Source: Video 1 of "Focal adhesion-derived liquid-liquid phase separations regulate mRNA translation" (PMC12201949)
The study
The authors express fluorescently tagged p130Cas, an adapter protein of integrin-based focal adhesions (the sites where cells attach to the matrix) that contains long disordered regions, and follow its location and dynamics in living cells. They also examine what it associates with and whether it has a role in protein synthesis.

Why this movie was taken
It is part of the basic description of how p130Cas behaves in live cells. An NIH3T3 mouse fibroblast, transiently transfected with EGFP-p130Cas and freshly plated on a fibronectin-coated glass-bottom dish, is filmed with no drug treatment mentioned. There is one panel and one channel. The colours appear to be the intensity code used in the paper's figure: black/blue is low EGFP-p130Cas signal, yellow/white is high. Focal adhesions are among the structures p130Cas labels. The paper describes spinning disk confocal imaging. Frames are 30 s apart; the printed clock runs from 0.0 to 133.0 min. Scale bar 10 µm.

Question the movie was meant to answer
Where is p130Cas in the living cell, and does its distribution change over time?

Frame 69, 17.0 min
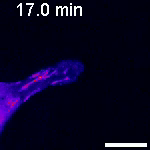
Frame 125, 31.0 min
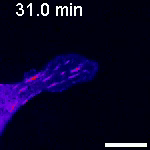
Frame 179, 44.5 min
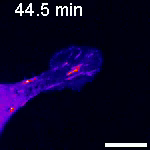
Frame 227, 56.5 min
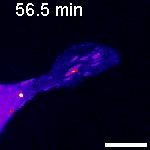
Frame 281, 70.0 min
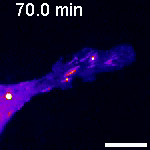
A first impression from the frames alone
Round p130Cas bodies arise on existing adhesions and then detach while the adhesion remains. Seen: for 44 min p130Cas is diffuse or in streaks and small adhesion spots. At 44-44.5 min a much brighter compact spot appears on each of two older streaks, and both spots are clear of their streaks by about 51 min, leaving dimmer streaks behind. Departures recur later, for example from the near-tip adhesion at 110.5-112.5 min and the upper front adhesion at 131-132 min. Known: focal adhesions usually lose protein by molecular exchange, disassembly or sliding, and p130Cas with FAK phase-separates in vitro. Inference: adhesions may nucleate p130Cas-rich condensates and release them whole into the cytoplasm, a route by which an adhesion could send a packet of signalling protein inward. Overexpression aggregates or vesicles are not excluded.

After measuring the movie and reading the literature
Protein droplets bud from cell adhesions, as published
In this cell, bright round droplets of p130Cas appear on existing attachment sites and then move off them, as the source paper already reports; of the two attachment sites followed closely, one lasted and the other faded within minutes.

What cannot be tested comes first: these single-plane, display-saturated movies cannot show where a droplet's protein comes from, whether it arises on or just above an adhesion, or whether it would form at normal expression. A strict automatic test of birth on bright sites is also only weakly positive (5 of 18).

Within those limits the observation is real. In this one cell, p130Cas is diffuse or streaky for 43.5 min; at 44.0-44.5 min saturated compact bodies appear on two older streaks. Body A slides along its streak for six minutes and leaves inward by 51 min; body B is gone by about 46.5 min. Two later departures are also there, one of them ending against a neighbouring adhesion. That makes 4 of 4 inspected.

Across Videos 1-3, 12 of 18 isolated births occur where the signal was already above the 75th percentile of random in-cell sites, against 4.5 expected. Of the six others, five were bodies already visible and one first shows beside a streak. Videos 2 and 3 show births on streaks by eye. Videos 4 and 5 show droplets near adhesions without a measured birth, and Video 6 cannot test it.

One part of the finding must be narrowed. The parent adhesion stays dimmer in only 1 of 2 cases: streak A loses about a fifth of its excess signal with the body present and nearly vanishes by 58 min, while B brightens. With one persisting, release need not follow disassembly, but two streaks support no general rule.

The interpretation is the paper's own. Title, abstract and text say condensates bud from focal adhesions, and Figure 1B plots this event with the adhesion peak still present at 6-7 min. The authors' FRAP, hexanediol, fusion, paxillin and FAK data favour liquid condensates over vesicles or solid aggregates. Overexpression is the main caveat. Nearest other work: tensin 1 condensates on adhesion disassembly and p130Cas-FAK phase separation in vitro.

One loose end: onset at 44.5, 40.0 and 42.5 min in the three 30 s movies could reflect a shared trigger. Video 4 has droplets from the start, and the three may be one session, so I rate this low. Overall: confirmed, explained and already published.

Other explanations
1. Bodies arriving from outside the focal plane. For: 1 of 18 births has no visible source and is off a streak; bodies dim and brighten as they move; return to adhesions occurs (Video 3 legend). Against: flat sharpness, excess of births at bright sites. Needs z-stacks. About 7%.
2. Vesicles or endosomes. For: round, mobile. Against: fusion into one larger round body, authors' FRAP and hexanediol. No membrane marker seen in what I read. About 4%.
3. Solid aggregates. For: 4-5x expression. Against: mobile fraction about 0.7 at 6 h. About 4%. That overexpression promotes liquid condensation is compatible with the best explanation.
4. Release requires adhesion disassembly (a rival mechanism, not an alternative identity). Fits A, not B: 1 of 2.
5. Display artefact. Saturation hides droplet mass but does not create bodies: maximum about 120 to 255 within a minute.

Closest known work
PMC12201949 (source, opened): same movie, event and conclusion. Left over: only the parent-streak measurements (2 streaks) and onset times.
PMC13396368 (opened, passages): tensin 1 condensates formed on adhesion disassembly, reversible reservoirs, endogenous tag. Same: adhesion-derived cytoplasmic condensates. Differs: tensin 1, tied to disassembly, whereas streak B persists.
PMC8791637 (opened, passages): p130Cas and FAK phase separation in vitro, integrin clustering. Differs: no droplet release from mature adhesions in the passages read.
PMC12637021 and PMC11166923 (listings only): tensin3 and talin phase separation.

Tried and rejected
Focus jump in Video 1: sharpness flat. In Video 3 sharpness rose before onset (7.13 at 35, 8.31 at 42, 9.0 at 44 min) and in Video 2 slightly (3.44 to 3.84), so a focus contribution there is not excluded.
Uniform dimming of parent streaks: rejected, 1 falls and 1 rises.
Mass balance: impossible, droplets saturate.
Shared background fluctuations between Videos 1-3: correlations -0.19 to 0.17, uninformative.
Strict birth test: only 5 of 18 pass the 90th percentile, 0 of 5 in Video 3, where streaks themselves fill the upper percentiles of the control sites. The test measures prior brightness, not adhesion identity, and one Video 1 birth (127.5 min) never moved, so not every body is released in view.
Growth of A after release: confounded by saturation and a possible merger.
Cytoplasmic threshold: cell-body signal rises gradually (45 at 25 min, 59 at 45 min), with no jump.

